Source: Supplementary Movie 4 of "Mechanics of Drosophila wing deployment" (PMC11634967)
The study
Newly emerged Drosophila melanogaster deploy their folded wings within minutes, powered by a rise in internal pressure and a flow of hemolymph (insect blood) into the wing. The authors combine imaging, mechanical tests and modelling to study how this works.

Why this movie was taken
To make hemolymph visible inside the wing. Fluorescent beads (500 nm) are injected into the abdomen of the fly before deployment and serve as hemolymph markers; they appear as white dots in grayscale. The fly is attached to a thin stick and filmed under a fluorescence binocular microscope. Flies are wild-type (Oregon-R). After an opening text card there are two panels: left, a wing during deployment (labelled "Expanding", with "+2min" in the last frame; what this time is counted from is not stated); right, an adult wing (labelled "Adult"). Wings contain tubular veins. Frame interval, playback speed and scale are not given.

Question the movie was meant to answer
Where in the wing are the beads found, and how do they move, in a deploying wing and in an adult wing?

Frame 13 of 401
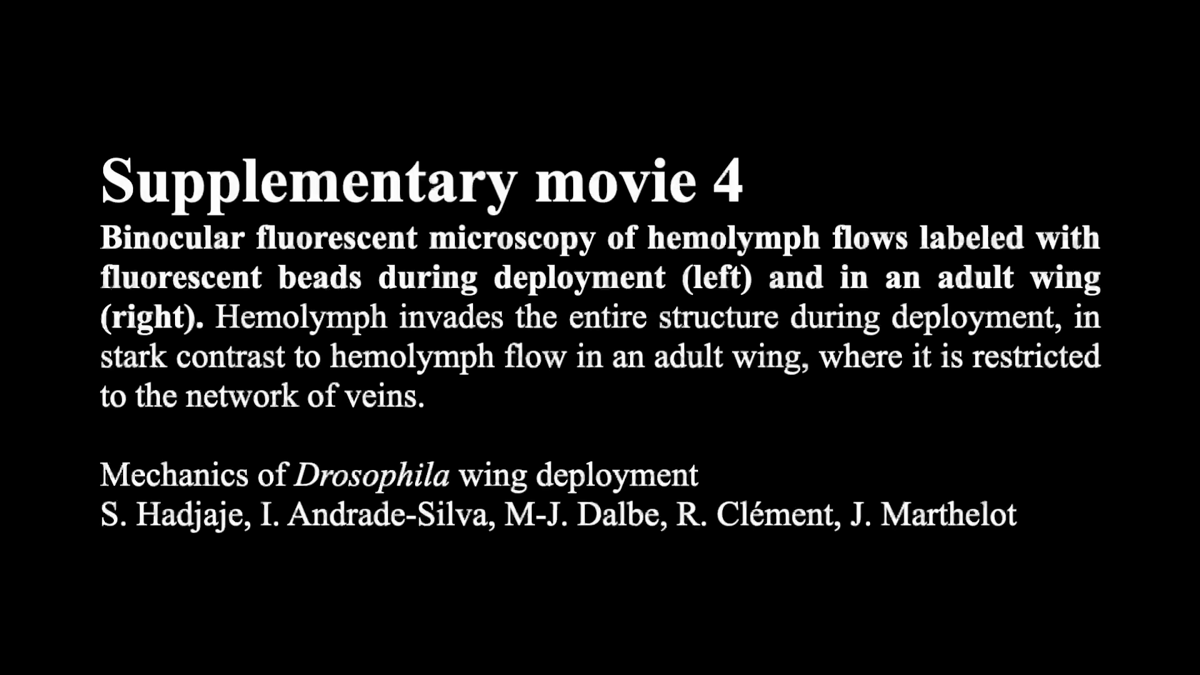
The Drosophila wing is a flattened sac made of two epithelial sheets, dorsal and ventral, each covered by the cuticle it secreted in the pupa, with tubular veins running between them. The authors' micro-CT of a folded wing (their Supplementary Movie 3) shows that the two plates already stand apart, joined by pillars that leave connected spaces between them. At emergence the sac is folded and its cuticle still soft. From other work, the fly swallows air and contracts its abdominal muscles, raising hemolymph pressure and pushing fluid through the hinge into the wing. The hormone bursicon triggers expansion and tanning and drives the later loss of the wing epithelium (PMC2925898); the cells leave for the thorax and the two cuticles fuse (PMC3538343), so that the veins remain as the open channels.

The experiment asks which spaces hemolymph can reach before and after that closure. The 500 nm beads injected into the abdomen should travel passively with the fluid, so bead positions report accessible space and bead motion reports flow; a region without beads could still hold fluid that they cannot enter.

No wing is visible yet, so its state cannot be judged from this frame. The opening card states the authors' conclusion, that hemolymph invades the whole deploying wing but stays in the veins of the adult, and the coming frames must test it.

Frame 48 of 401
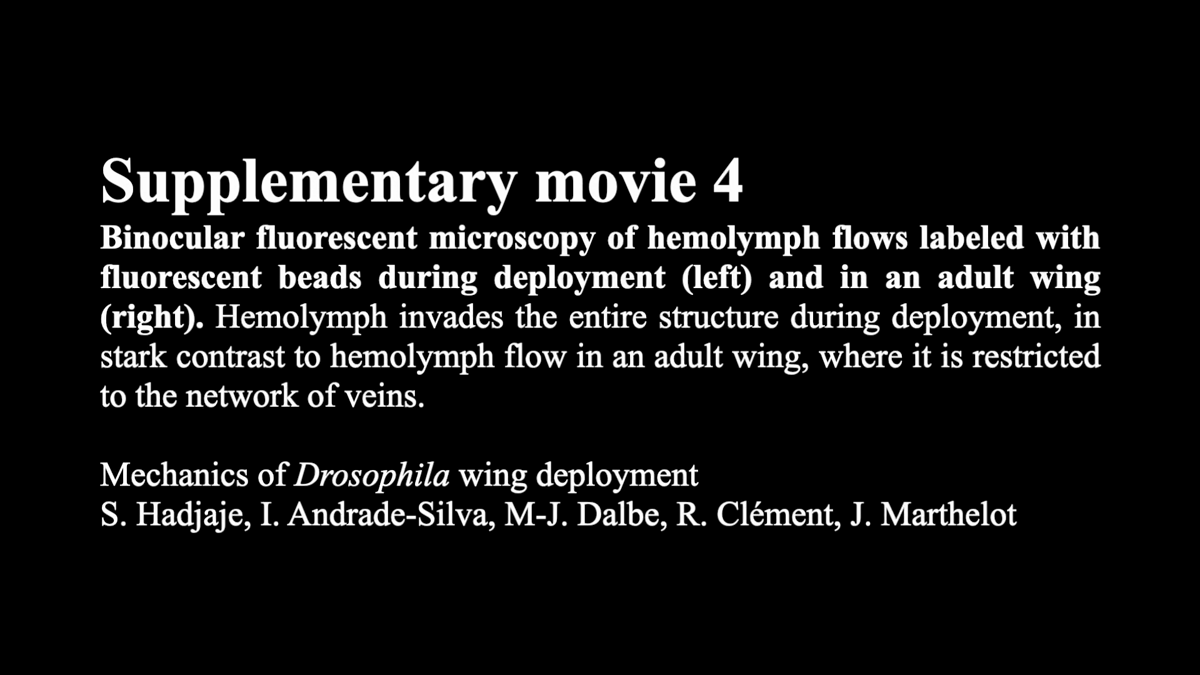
Neither the deploying nor the adult wing has come into view: the title card simply stays up through frame 48, so this interval says nothing about how hemolymph moves, and the stillness reflects the card, not a pause in the fly.

The two wings to come should differ in a testable way. If the dorsal and ventral sheets are still separable during deployment, beads should appear between the veins as well as inside them, and pressure could then act over the whole blade to unfold it. If the sheets have bonded in the adult, beads should line up in narrow tracks along the veins. Beads confined to veins in both wings would instead argue that the veins alone carry the fluid that the beads can follow.

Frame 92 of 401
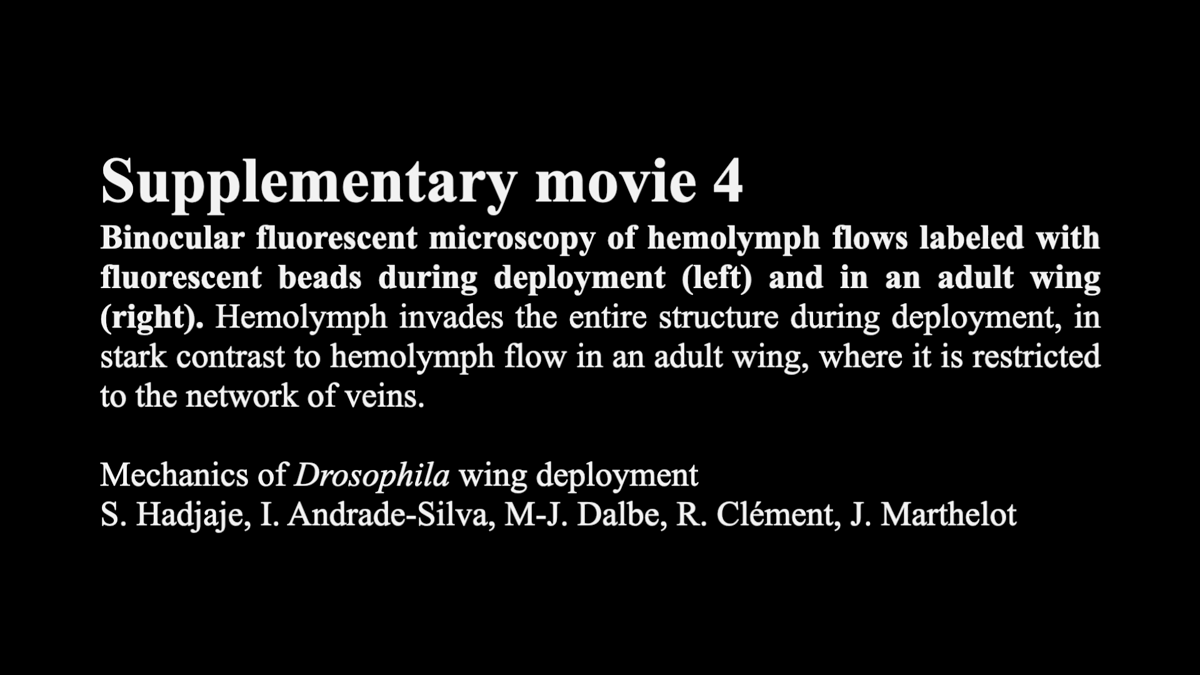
The wings are still out of view behind the title card at frame 92, so this interval adds no evidence about hemolymph; the card's slight dimming probably begins a fade to the recordings and has no physiological meaning.

When the wings appear, bead motion will need as much care as bead position. A wing that is still filling should take in more hemolymph than it returns, so beads should on balance move from the hinge toward the tip and margins. An adult wing has a nearly fixed volume, so inflow must be matched by outflow; in other insects, hemolymph typically runs outward in the anterior veins and back in the posterior ones, helped by pumping organs in the thorax. Stationary beads would be ambiguous, since they may have stuck to the wall or lodged in a narrow space while the fluid around them kept moving.

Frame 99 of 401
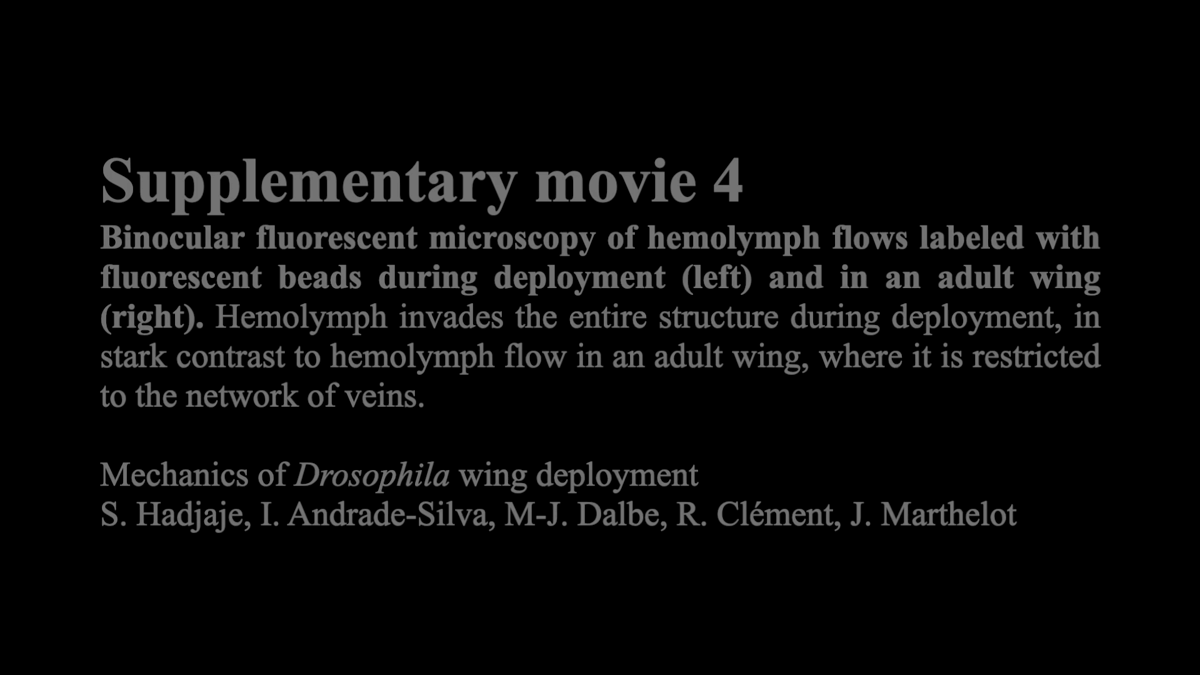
Neither wing is visible yet: through frame 99 only the title card is present, now clearly fading as the last note suspected, so hemolymph flow and bead position in the deploying and adult wings remain untested.

One caution applies once the recordings start. Each bead is far smaller than a wing cell, so beads should pass wherever the dorsal and ventral sheets stand even a micrometre or so apart, and their presence between veins would be strong evidence of open space there. The beads entered through the abdomen, however, and must mix with body hemolymph and cross the narrow hinge first. An empty region early in deployment could therefore mean that marked fluid has not yet arrived, or that a fold is still pinched shut, rather than that the sheets have bonded. In the adult, empty intervein regions beside bead-filled veins would be much harder to explain by late arrival.

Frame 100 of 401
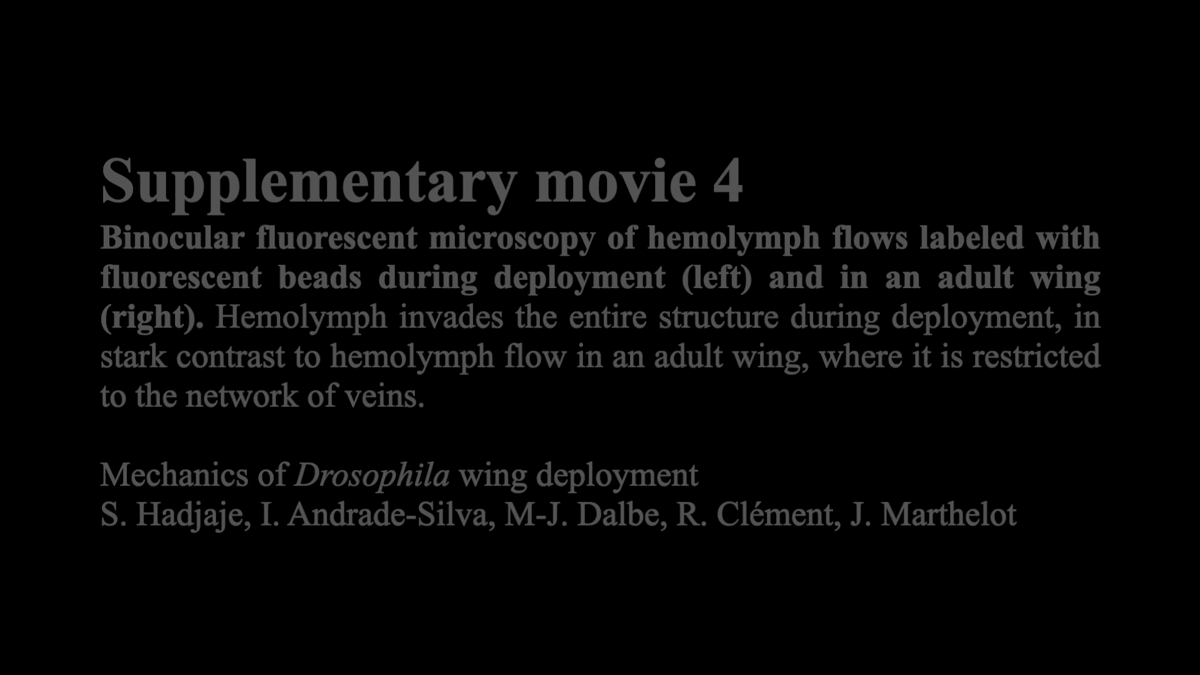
Neither the deploying wing nor the adult wing has appeared by frame 100. The title card has only faded further, so this single-frame step shows nothing about hemolymph, and the predictions in the earlier notes still stand untested.

One further point will matter when the two wings are compared. They probably differ in driving pressure as well as in open space. In the authors' pressure recordings, a newly emerged fly builds its internal pressure over roughly a quarter of an hour to a plateau of about 2.5 to 3 kPa, the wings open while it is held there, and the pressure afterwards drops to a few hundred pascals. Adult circulation therefore probably runs at much lower pressure. Bead speed alone could not show that the wing's two sheets have bonded, because slower beads might simply reflect a weaker push. Where the beads travel, between the veins or only along them, is the better test of wing structure.

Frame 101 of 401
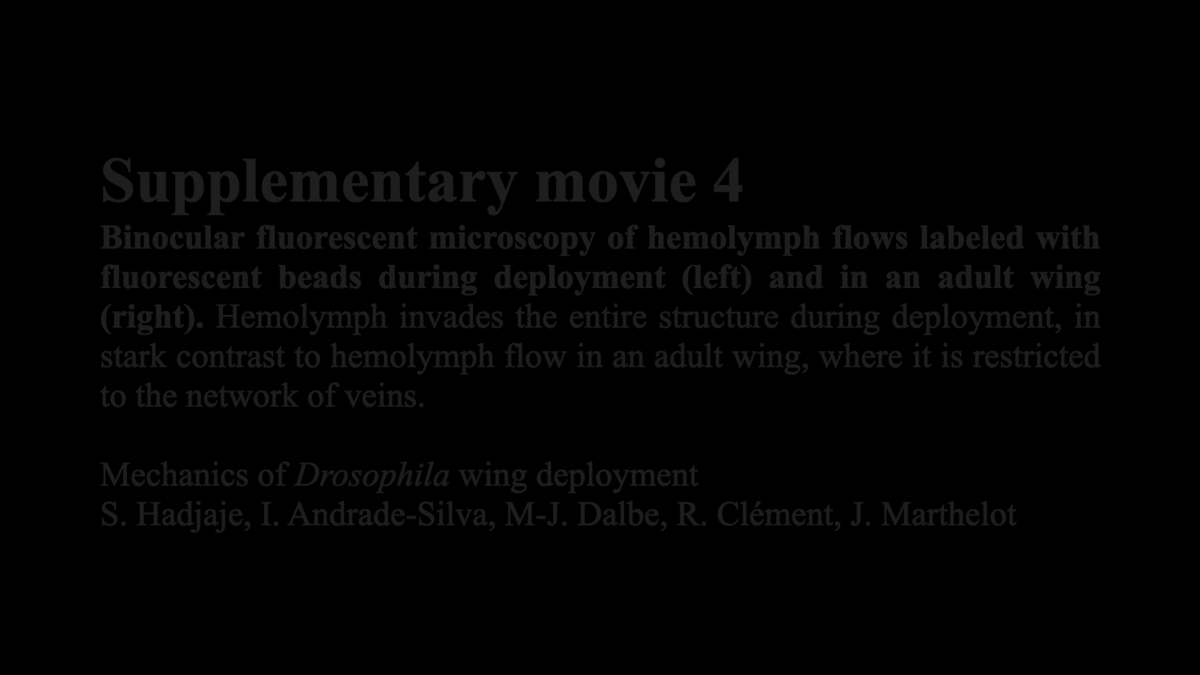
Neither the deploying nor the adult wing is visible at frame 101. The title card has faded almost to black, so this step carries no information about hemolymph, and the earlier predictions stand untested.

Folding itself could complicate the first look at the deploying wing. While the blade is still folded, several layers of it lie on top of one another, and a binocular fluorescence view collects light from all of them. A bead that seems to sit between veins could therefore be inside a vein of an overlapping fold. The evidence that hemolymph separates the dorsal and ventral sheets will be more secure once the blade has flattened, or if beads spread broadly across a region instead of following narrow tracks. The adult wing is already flat, so its bead positions should be easier to assign to veins or to the spaces between them.

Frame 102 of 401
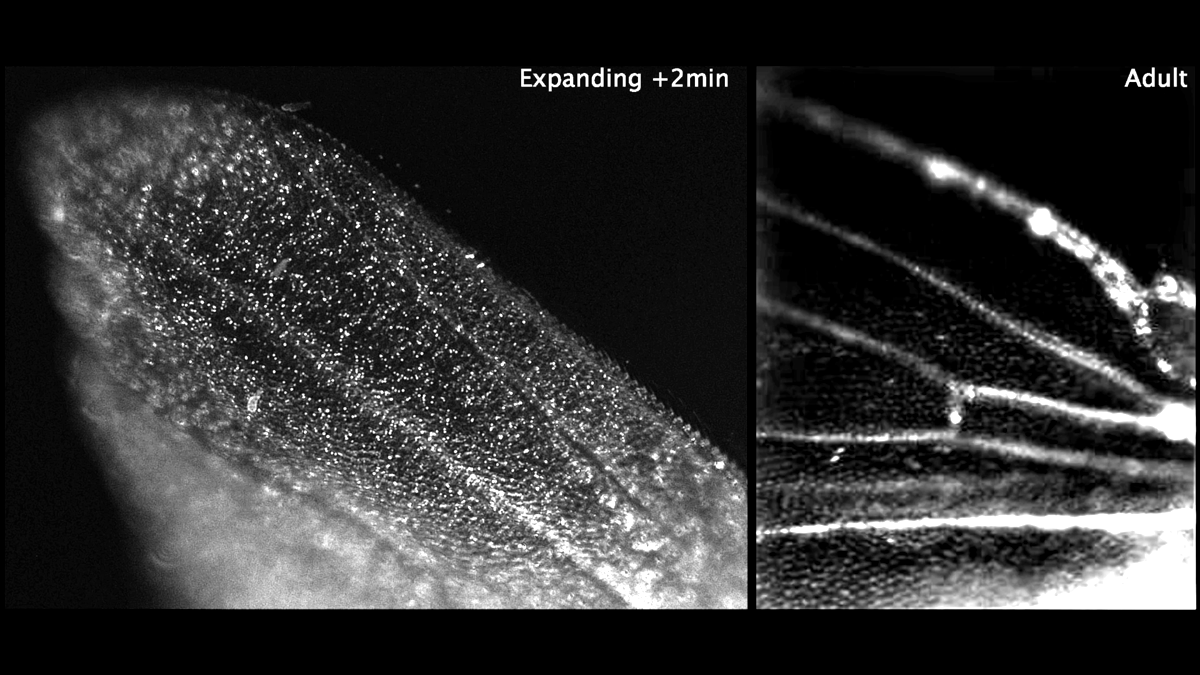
Hemolymph in the deploying wing has reached the space between the dorsal and ventral sheets: bead-like points are scattered irregularly across the blade between the veins, with denser bands probably marking veins. The blade is already broad and flat, so overlapping folded veins are an unlikely explanation in its centre. The pattern fits two sheets held apart with open space around the pillars that join them, so pressure could act over the whole surface while the pillars keep the wing from ballooning. The posterior side is too hazy to judge.

In the adult wing, the strongest signal follows the longitudinal veins as they converge on the hinge, and the anterior crossvein that probably joins L3 to L4. The membrane between the anterior veins is much darker, as expected if the sheets have bonded, although the display is clipped to black there and could hide faint beads. Between probable L4 and L5 and behind L5 the membrane is brighter but carries a fine, regular texture, probably wing hairs and cuticle ridges with faint autofluorescence; the posterior blade at the hinge is saturated and cannot be judged. Such autofluorescence could also add to the signal in the veins and to the finest dots in the deploying wing.

This first view of both wings shows position only; flow still has to be seen.

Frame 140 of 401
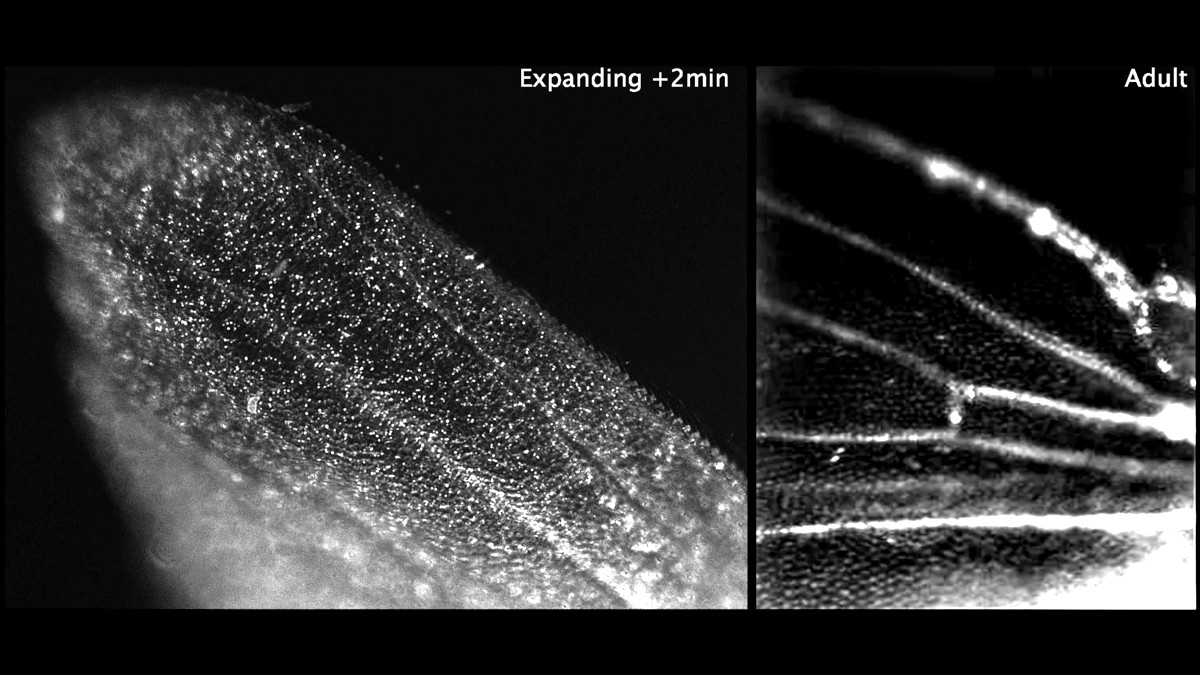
Hemolymph is moving through the adult veins while the regions between them stay closed to beads. A train of bright beads occupies the vein that is probably L3, just distal to the anterior crossvein, then is gone, and the beads in the anterior marginal vein are rearranged around two fixed bright spots. Smaller changes along the posterior edge of L5, and perhaps in distal L4, suggest traffic there too. The fixed spots, like the one in the crossvein, may be beads stuck to the wall or lodged in place, or autofluorescent sense organs, so flow continues past them. No comparable beads cross the intervein texture, which supports bonded sheets better than position alone did. Flow direction cannot be read from these moments.

The adult's bead pattern then returns to its starting arrangement: only three distinct images have been shown and the first is now repeated, so the clip has looped; this is not evidence of a physiological rhythm.

In the deploying wing, dots still fill both veins and intervein regions, and about three in four keep their place in the tissue from one image to the next. Most beads there are therefore held, or some of the dots are cuticle, while the rest may be moving. No net drift is clear and the blade outline barely changes. Hemolymph has access to the visible central blade; active inflow at this stage remains unshown.

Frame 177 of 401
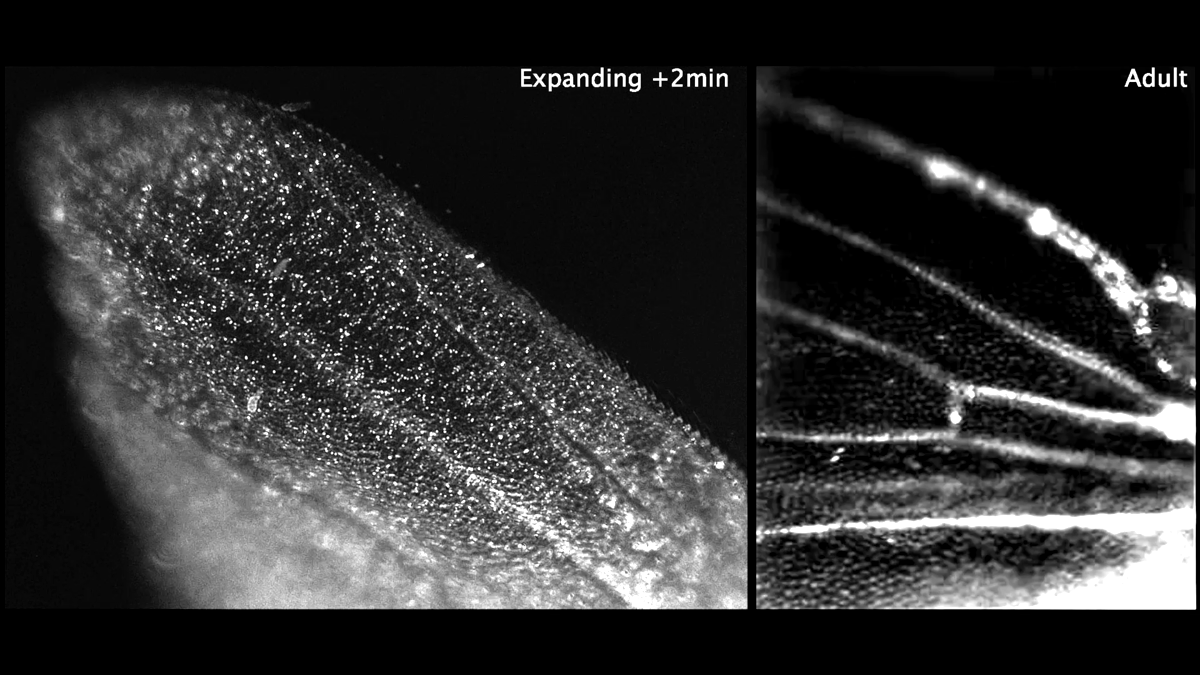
Hemolymph in the adult still moves only along the veins, and unevenly among them. Bead clusters rearrange in the anterior marginal vein around spots that stay put, and a short train of beads appears in probable L3 distal to the anterior crossvein, then disappears. L2 is a string of dots that hardly change place, so its signal probably comes from stuck beads or vein cuticle, with any flow too fast or too sparsely marked to resolve. From other work, this circulation keeps living tissue in the wing supplied and hydrated, including sensory organs (PMC10036482).

The adult pattern again ends where it began, and its three images match the earlier ones; this bead train is therefore the same passage replayed, not a second pulse.

In the deploying wing, dots still occupy veins and the spaces between them. The blade swings slightly about its hinge, and only about six dots in ten keep their place in the tissue across that step, fewer than before, so some beads have probably moved or left focus. They show no consistent hinge-to-tip drift, and the blade area changes by less than one per cent. At the end of the interval the deploying wing also returns to its first image, so its clip loops too, after six images. The spaces between the sheets stay open, but this interval does not show filling.

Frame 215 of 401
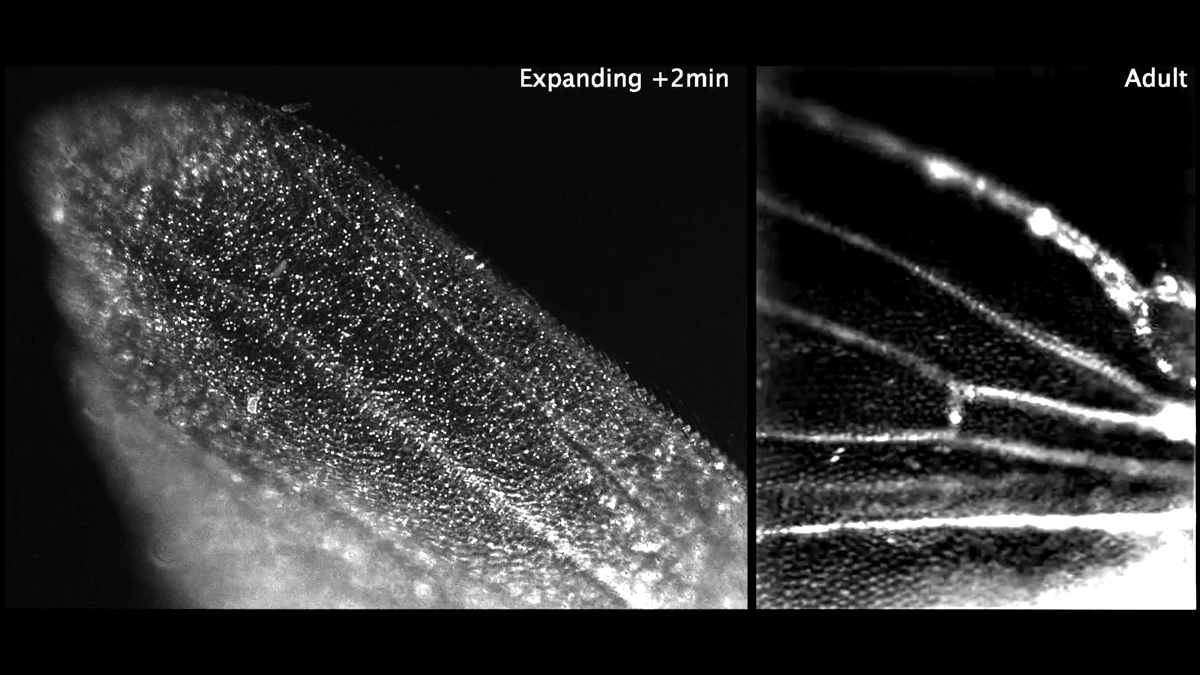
Adult hemolymph is still carried through some veins and kept out of the bonded regions between them, but this interval replays the same passage. The bead train in probable L3 appears, holds one arrangement, then vanishes, while clusters in the anterior marginal vein change around persistent spots before the starting pattern returns. The held pattern is a repeated image, so it should not be read as a pause in flow. The train's arrival and departure each fall between distinct images, which is why neither direction nor speed can be recovered.

Vein calibre may contribute to the uneven traffic. The anterior marginal vein is broad and packed with beads near the hinge, whereas L2 and distal L3 are thin; because resistance rises steeply as a tube narrows, thin veins probably carry less fluid at the same driving pressure.

The deploying wing also repeats its earlier images, with most dots fixed in the tissue between its veins and no clear net drift or expansion. That fits an open space between its sheets, but a replay adds no new evidence of filling.

